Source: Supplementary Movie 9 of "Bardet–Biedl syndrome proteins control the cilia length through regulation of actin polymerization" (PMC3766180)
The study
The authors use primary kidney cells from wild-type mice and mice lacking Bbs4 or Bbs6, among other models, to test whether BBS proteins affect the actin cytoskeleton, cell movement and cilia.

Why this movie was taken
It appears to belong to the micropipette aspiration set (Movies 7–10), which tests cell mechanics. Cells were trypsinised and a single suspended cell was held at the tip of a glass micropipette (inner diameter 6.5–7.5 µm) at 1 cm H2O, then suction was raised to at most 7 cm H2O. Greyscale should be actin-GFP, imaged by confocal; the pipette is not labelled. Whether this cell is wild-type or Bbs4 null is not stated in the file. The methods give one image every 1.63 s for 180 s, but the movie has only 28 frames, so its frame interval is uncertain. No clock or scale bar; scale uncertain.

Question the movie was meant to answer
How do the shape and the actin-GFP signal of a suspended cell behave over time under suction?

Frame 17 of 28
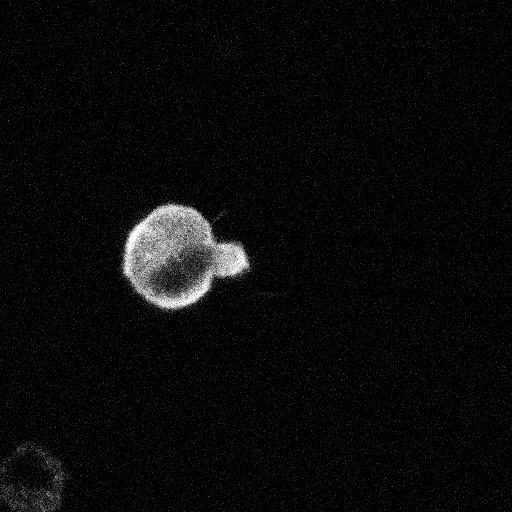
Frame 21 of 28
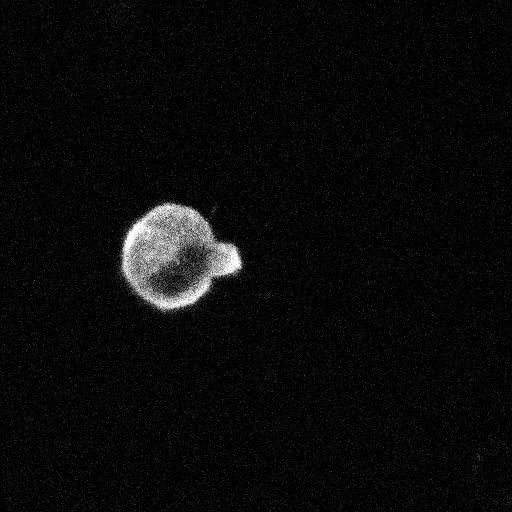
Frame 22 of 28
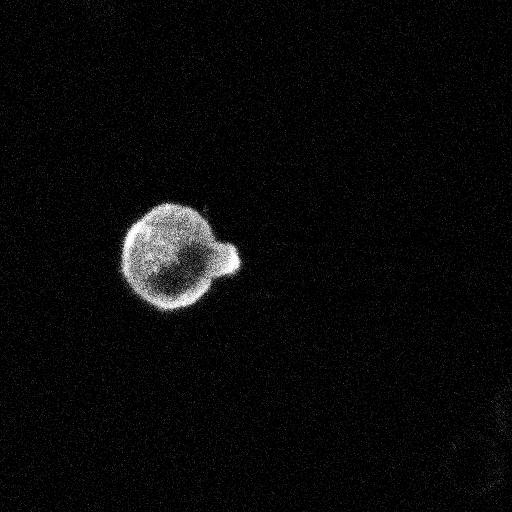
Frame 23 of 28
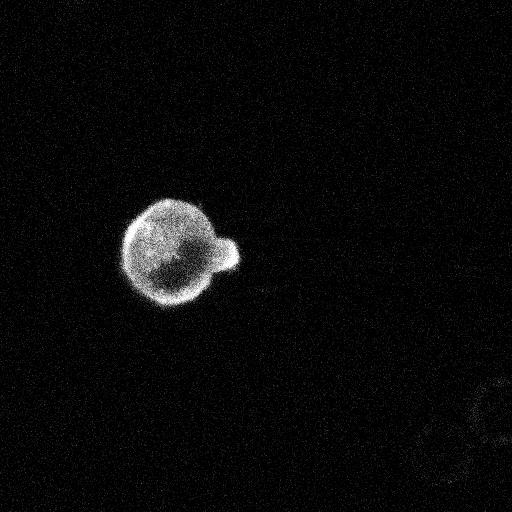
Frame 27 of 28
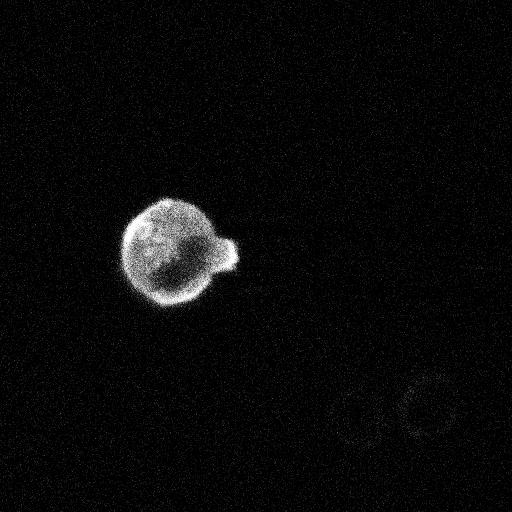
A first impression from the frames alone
Actin becomes concentrated in the cap while the tongue shortens, and stays there after motion stops. Frames: from frame 17, with the body rim steadily sharp, the tongue shortens. Actin-GFP grades from a dim base to a band across the front, which persists through the quiet frames 23–28. Before retraction (8–15) the front of the tongue was filled broadly, without this band. Known from other cells: actin and myosin can gather at loaded or bleb-like cortex and pull it back. Inference: the band is either cortex assembled or recruited at the loaded site, or an existing shell compacted as its area shrank. Its persistence means it is not only a transient of the movement. The gain is modest and the brightest pixels may be saturated.

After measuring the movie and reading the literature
Actin at a retracting cell tip: modest concentration
In one of the two filmed kidney cells with an actin signal, the tip of the part sucked into a pipette became modestly brighter in actin-GFP as it slid partly back and stayed so, but the other cell's tip dimmed slightly as it shortened, and neither the cause nor the exact focal plane could be established.

The tests that could say why the cap brightens cannot be run here: there is no membrane dye, z-stack, F-actin probe or pressure record. The one comparison cell came out against a general effect. What follows concerns one cell of two.

A suspended kidney cell drawn into a pipette extends a tongue, then partly withdraws it. The first reader saw an actin-GFP band form across the tip during withdrawal and stay. That is partly right.

The band is visible and persistent. From frame 17 to 28 the saturation-corrected cap peak rises from 225 to about 250 while the body rim drifts slightly down. Against frame 2, when the tongue had about the same length and the rim the same brightness, the late cap is 15-19% brighter at its peak and 23% brighter in its lower quartile, which saturation does not reach.

Several measurements weaken this. Frame 17 is a refocus: the body rim brightens by half in one frame and the brightfield partner shows a pipette shift and focus change, so 'no band before, band after' cannot be read across it. The frame 2 comparison crosses it too, and the tongue's section is narrower afterwards, so the slice may graze the cap. The band is not new, since frame 2 already has the same profile. A dark region, probably the nucleus, sits closer behind the tip when the tongue is short and supplies part of the contrast. Most of the cap gain occurs in frames 17-22, and the front-14-px sum has no significant trend over frames 17-28.

In Movie 7, the only other GFP cell, the cap at matched length is unchanged (0.98) and dims as the tongue shortens. So shortening alone does not brighten a cap. Its retraction was only partial.

The cause is open. A fixed shell compacted by the estimated surface should brighten about 1.5-fold; the peak rises about 1.1-fold, side walls do not clearly rise and tongue total falls. Saturation and free actin-GFP soften that test. Retraction starts before the cap can be measured reliably, so nothing shows that the cap pulls.

The passages, Figs. 2 and 3 and supplement text read in the source paper do not report it; the Fig. S1 image could not be displayed. Earlier pipette studies already describe leading-edge actin recovering, including in retracting blebs, and some cells retracting under suction. New here is only a cap above its early level, in one cell of unknown genotype.

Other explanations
(a) Optical plane and geometry, about 35%: refocus at 17, then continued focus drift (pipette contrast 110->53 over 17-28). For: width near the tip is 34-36 px in frames 2-11 but 30-32 from frame 16, so the slice may graze the cap, and the frame 2 comparison crosses the refocus; the largest steps are 16->17->18. Against: within 17-28 width is constant at 30-32 and does not explain the cap rise (Spearman 0.42, p=0.17); rim is stable, though that does not prove a stable plane in the tongue.
(b) Displaced dark zone, probably the nucleus: about 80% as a contributor to base-to-cap contrast, under 10% as the whole. It extends into the tongue in frames 4-12; in Movie 7 the same excess varies inversely with length (1101 at L35, 1628 at L26). It cannot raise the cap's own lower quartile.
(c) Saturation or display scaling creates the rise: under 5%; the lower quartile, below saturation, rises too.
(d) A pre-existing polar actin mass moving into the section: under 10%. Fig. 2E shows one bright off-centre actin accumulation on both suspended cells. No evidence that it is this cap.
(e) Cap actomyosin drives retraction: about 7%. Retraction begins at 15->16, before cap brightening can be measured; lost suction could also shorten the tongue.

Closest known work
Nearest: PMC4769095 (opened; IFT88 chondrocytes, LifeAct): leading-edge cortical actin drops at bleb onset and recovers toward its initial value, including 'one bleb with retraction'; some cells elongate then retract. Left as new: a kidney cell in which the cap ends above its early level at the same length, in 1 of 2 cells, focus uncontrolled.
PMC3439462 (opened; GFP-actin chondrocytes, includes 5.48 cmH2O/s and 7 cmH2O): leading-edge cortex breaks down or blebs then remodels while the rear cortex stays stable. Same cap-versus-rim measure; there the cell continues to deform.
PMC4255193 (opened; hMSC): 8-10% of cells retract late in 180 s aspiration; cortex re-forms in blebs.
PMC4769141 (opened; hMSC): new cortex at the bleb front; actin-GFP gives more cytoplasmic signal and less blebbing, a probe caution.
PMC11217425 (opened; HEK): F-actin accumulates at the NECK, a different site.
PMC4632591 (search abstract only): bleb retraction model. PMC2064524 could not be opened.

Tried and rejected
Frame 16-to-17 comparison: rejected because of the refocus. Shell mask from a fixed-threshold edge: rejected because blur and the dim spur in frames 4-7 shift the edge; centreline alignment used instead. Base-to-cap contrast as evidence of recruitment: rejected, it tracks the dark zone in both GFP cells. Shortening as sufficient cause: came out against, Movie 7's cap dims. Saturation as the whole cause: rejected by the lower quartile. Bleaching: wrong sign; rim loses about 3% over 17-28. Repeated frames: frame-to-frame difference 7.4-8.6 throughout. Fixed-content compaction: predicts more rise than seen, not excluded.

